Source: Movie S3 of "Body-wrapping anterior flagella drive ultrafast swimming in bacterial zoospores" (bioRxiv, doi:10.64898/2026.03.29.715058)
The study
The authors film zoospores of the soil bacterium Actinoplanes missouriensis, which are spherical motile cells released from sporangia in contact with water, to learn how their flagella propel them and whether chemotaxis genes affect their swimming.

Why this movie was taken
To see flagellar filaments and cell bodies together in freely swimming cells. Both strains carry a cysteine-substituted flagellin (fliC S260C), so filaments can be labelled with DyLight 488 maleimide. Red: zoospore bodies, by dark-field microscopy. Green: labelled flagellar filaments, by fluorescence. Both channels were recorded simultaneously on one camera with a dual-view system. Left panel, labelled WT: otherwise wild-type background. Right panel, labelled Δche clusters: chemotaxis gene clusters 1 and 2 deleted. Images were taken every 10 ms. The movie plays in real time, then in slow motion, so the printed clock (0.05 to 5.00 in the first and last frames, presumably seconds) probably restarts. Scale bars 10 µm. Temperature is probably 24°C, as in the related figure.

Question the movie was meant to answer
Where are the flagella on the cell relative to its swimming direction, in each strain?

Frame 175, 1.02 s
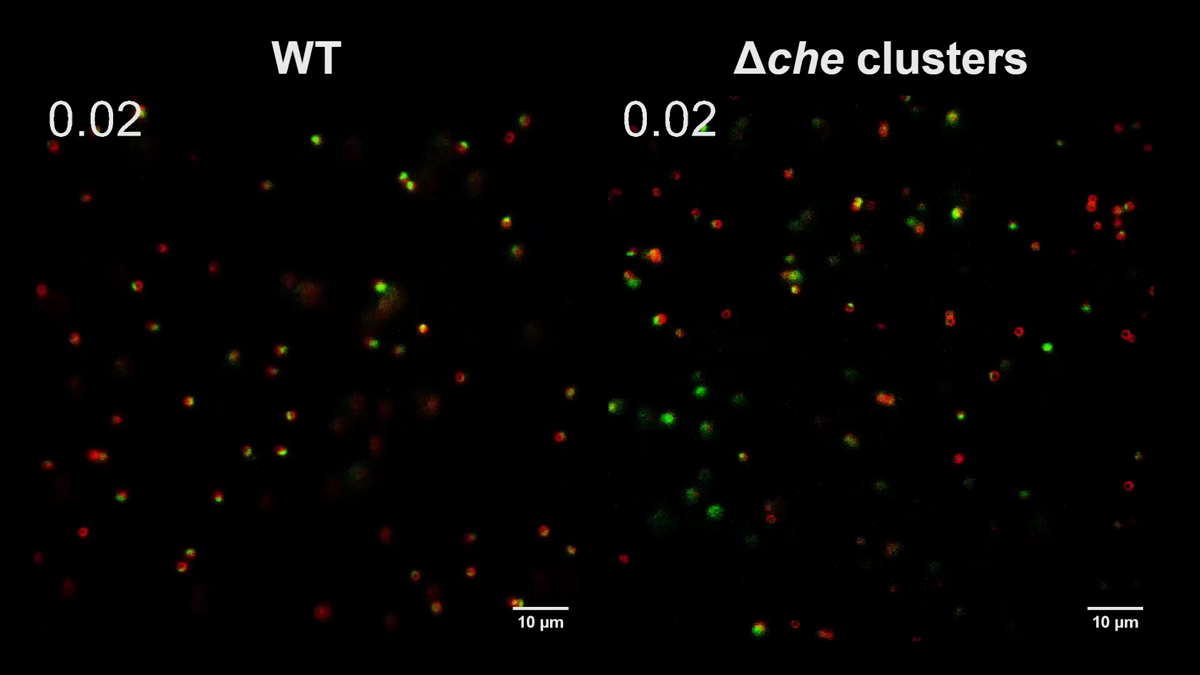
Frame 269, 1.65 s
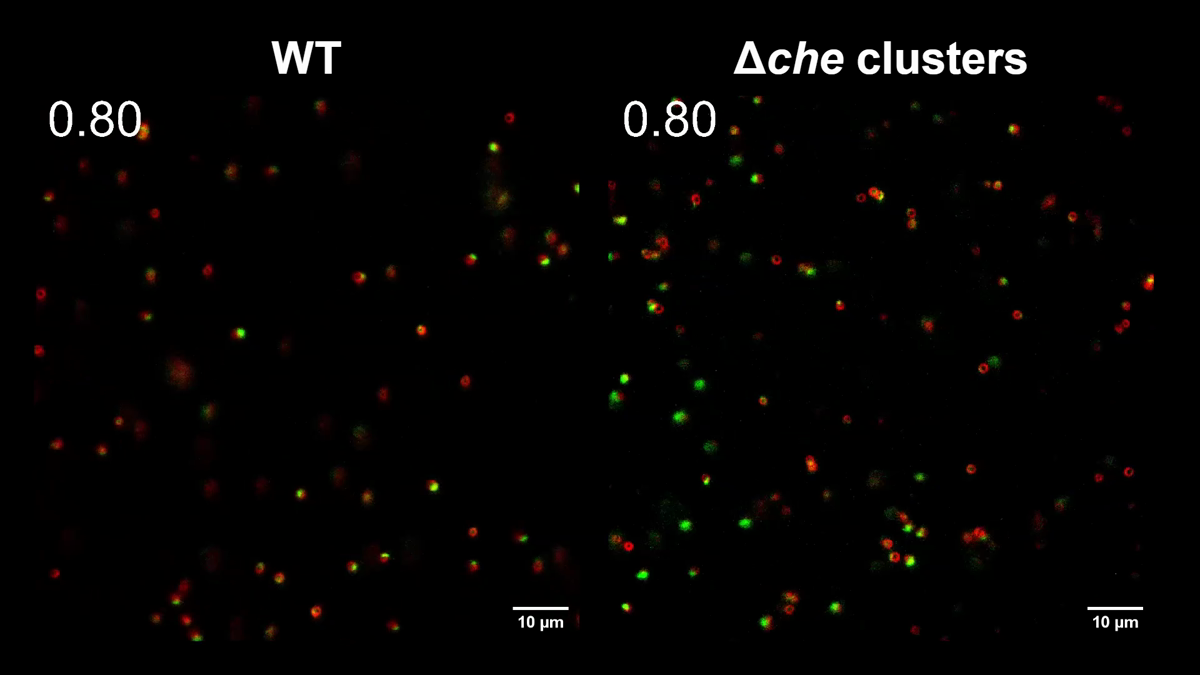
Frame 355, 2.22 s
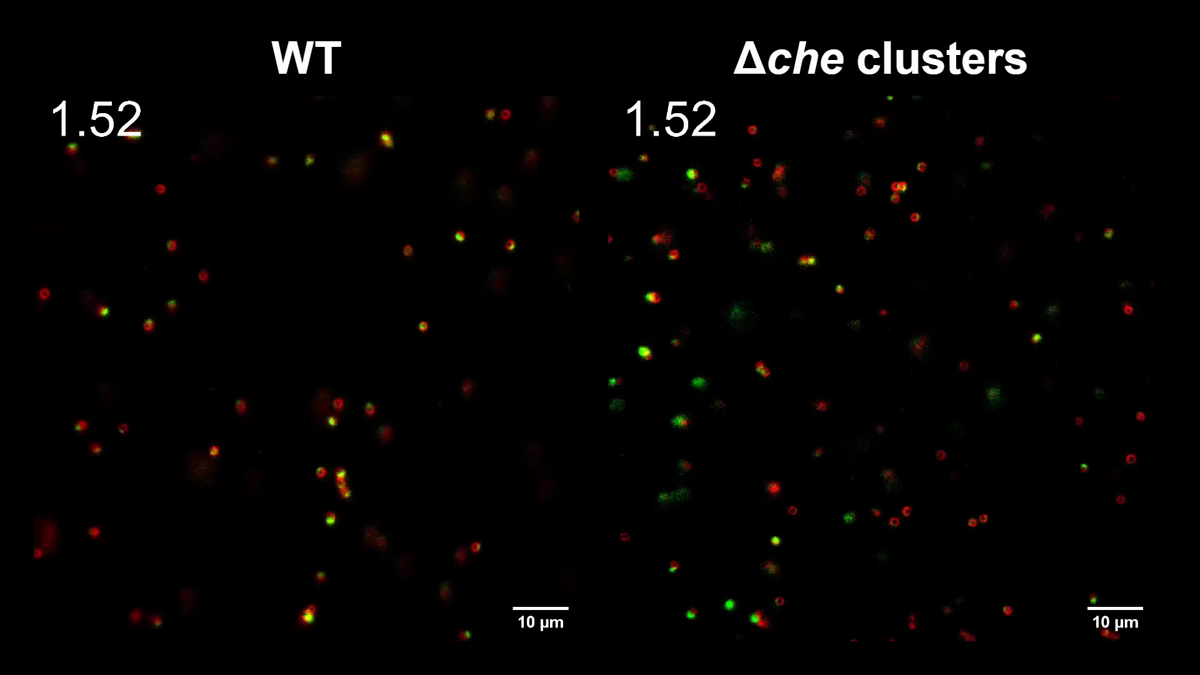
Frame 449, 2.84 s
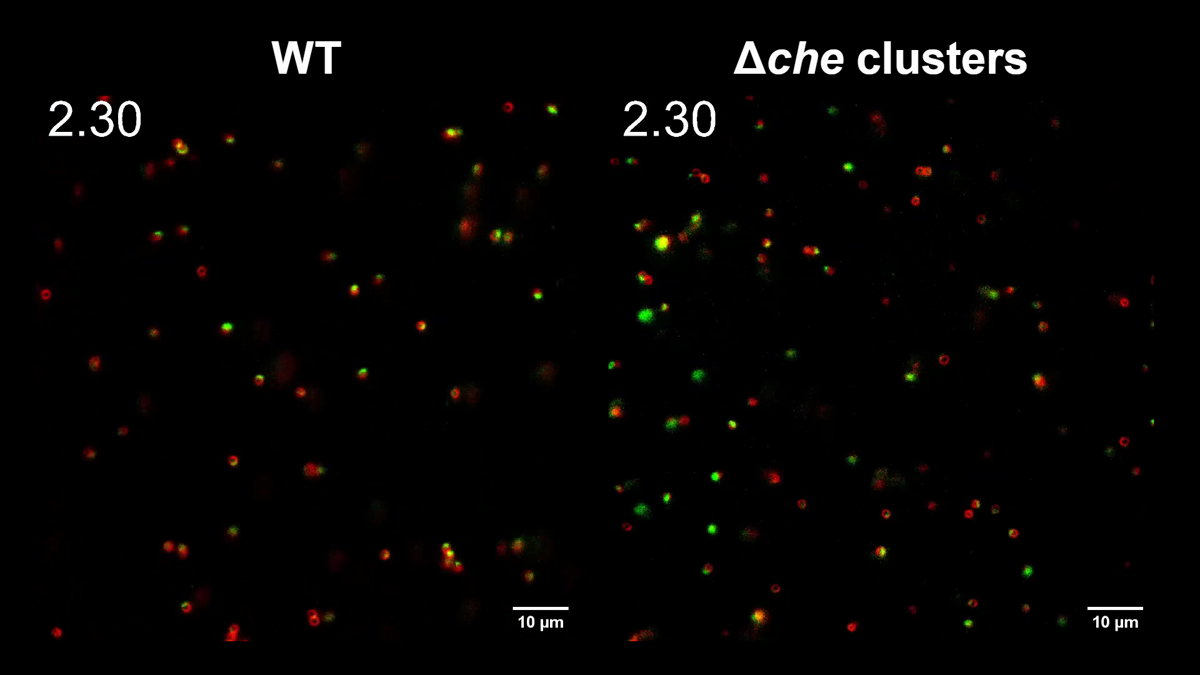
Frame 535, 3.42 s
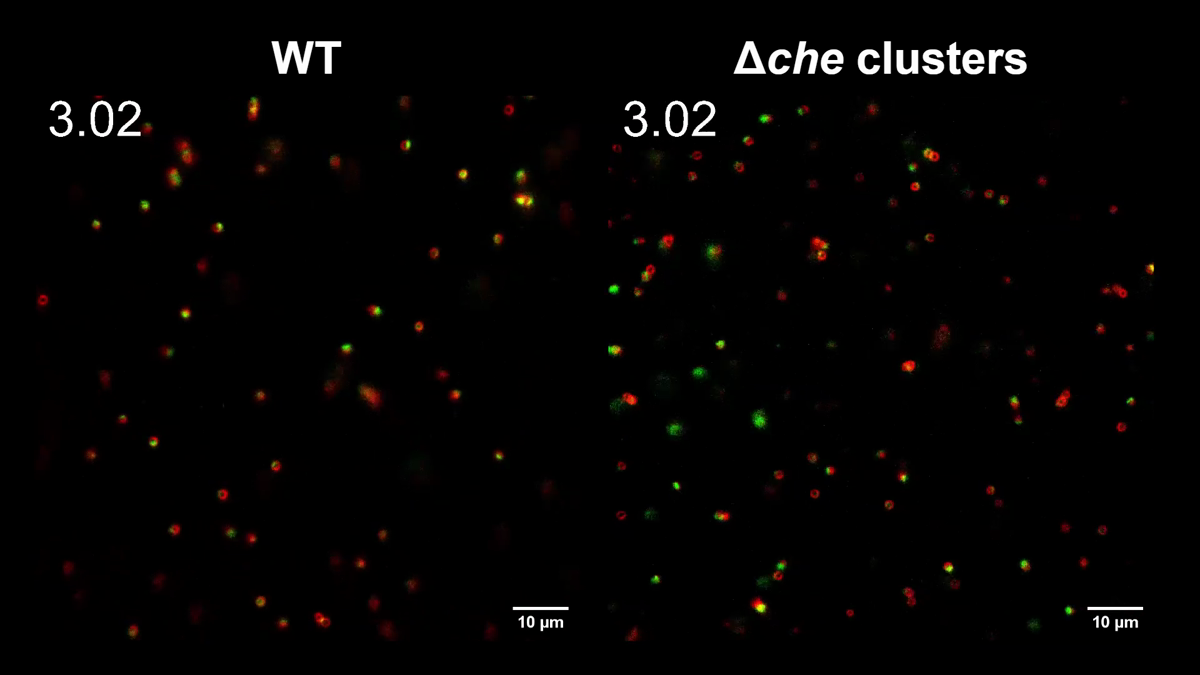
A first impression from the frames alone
Flagellar tuft leads and pulls the cell, with or without che clusters 1 and 2. Seen: in the tracking behind the notes, the labelled tuft was mostly ahead of the body in 116 of 119 wild-type and 154 of 157 Δche tracks with a readable tuft. Some cells give more than one track. All six exceptions were members of linked cells. Known: many well-studied flagellated bacteria normally push the body from behind, although some can pull or wrap their filaments. Inference: pulling is the default swimming mode here, and its polarity is set by motor direction and filament handedness or wrapping rather than by these che genes. The third predicted che locus is untested.

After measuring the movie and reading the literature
Actinoplanes zoospores swim with their flagella in front
In 114 of 115 wild-type tracks and 145 of 152 tracks lacking chemotaxis gene clusters 1 and 2, the labelled flagella of swimming zoospores lay on the leading side of the cell, which is the main result that the source paper itself reports from this movie.

What cannot be settled here comes first. Motor rotation sense and the third chemotaxis locus are untested, the counts are tracks rather than cells, and few cells faster than 120 µm/s were tracked.

The question was whether zoospores of Actinoplanes missouriensis travel with their flagella ahead of the body, and whether chemotaxis gene clusters 1 and 2 matter. Independent tracking of the slow-motion half says that they travel flagella first and that these clusters are not required. The green centroid led the red body in 114 of 115 wild-type and 145 of 152 mutant tracks, by a median of 0.38 and 0.32 µm, about a third of a cell diameter.

The tests that could have undone this did not. A camera misregistration of about 0.5 to 1 pixel exists, but the uncorrected lead is positive in all eight directions of travel, and a position-dependent correction gives 114 of 115 and 148 of 153. The lead hardly changes with speed, which speaks against an exposure lag. Shuffling brings it to 50%. Removing the brightness and offset thresholds leaves 145 of 149 and 180 of 186.

Some results went the other way. Of eight exception tracks, five are linked cells, two lie on the scale-bar overlay and one is unfocused. In turning tracks the tuft led both before and after in 42 of 47; one failing wild-type cell looks single but was leaving focus. In Movie S6, one mutant cell, the bundle is mostly on the leading face but sometimes below or behind the body centre as it rotates. Movie S4 lacks a body channel, and S5 and S8 cannot test the point.

The interpretation is therefore supported in part. Flagella-first swimming independent of che clusters 1 and 2 is seen. Pulling is inferred from position; the paper's high-speed figures show short filaments wrapped around the front half as a right-handed helix. That motor direction and handedness set the polarity is inference, and the paper's own model is marked 'CCW?'.

The finding is the source paper's headline: title, abstract, results, Fig. 2a and this movie's caption state it, in both strains and through turns. Only the counts and artefact tests are added. P. putida in its wrapped mode (PMC5711944) and the coccus MC-1 (PMC7010408) are the nearest other cases opened; they alternate modes or combine pulling with pushing. The result is real and already reported, so its interest as a new lead is low.

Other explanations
Dual-view misregistration: predicts a sign reversal with direction; 8 of 8 sectors positive in both strains and 114/115, 148/153 after linear correction. For it: a real 0.5-1 px error exists. <1%.
Time lag between channels: predicts lead growing with speed; slopes -0.03 and +0.10 px per 100 µm/s. <1%.
Pairing with neighbours: isolated detections give 95/95 and 114/119. <1%.
Selection of readable tufts: dropping thresholds gives 145/149 and 180/186. Unlabelled or unfocused cells and cells >120 µm/s remain largely unscored; about 2% that they differ.
Polarity maintained by che cluster 3: cannot be tested here; about 5%.

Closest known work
Nearest: the source preprint 10.64898/2026.03.29.715058 (opened): same movie, same claim; only the track counts and the artefact tests are added here.
PMC5711944, Pseudomonas putida (opened, passages): the flagellated pole leads in the wrapped mode; differs as one of several alternating modes, slow, left-handed helix.
PMC7010408, magnetotactic coccus MC-1 (opened, passages): fast coccus with one bundle often in front; differs as one pulling and one pushing bundle.
PMC3569393, A. missouriensis genome (opened, passages): flagellated chemotactic zoospores; nothing on flagellar position during swimming in those passages.
PMC6158295, Helicobacter suis (not opened, abstract): wrapped and extended bundles at opposite poles.
Candidatus Ovobacter propellens front bundle: known only through the source paper's citation.

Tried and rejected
Rejected: fixed and position-dependent misregistration, exposure lag, neighbour mispairing, chance alignment, threshold choice. Sought and not found: a trailing-tuft population of single cells among the eight exceptions. Narrowed: an earlier version of this report counted turn tracks separately before and after and said 'nearly all'; counted together they are 42 of 47, with five failures shown. Failed: first detection script, out of memory. Not relied on: automated Movie S6 measurement. Literature searches for the same arrangement returned nothing closer than the papers listed.

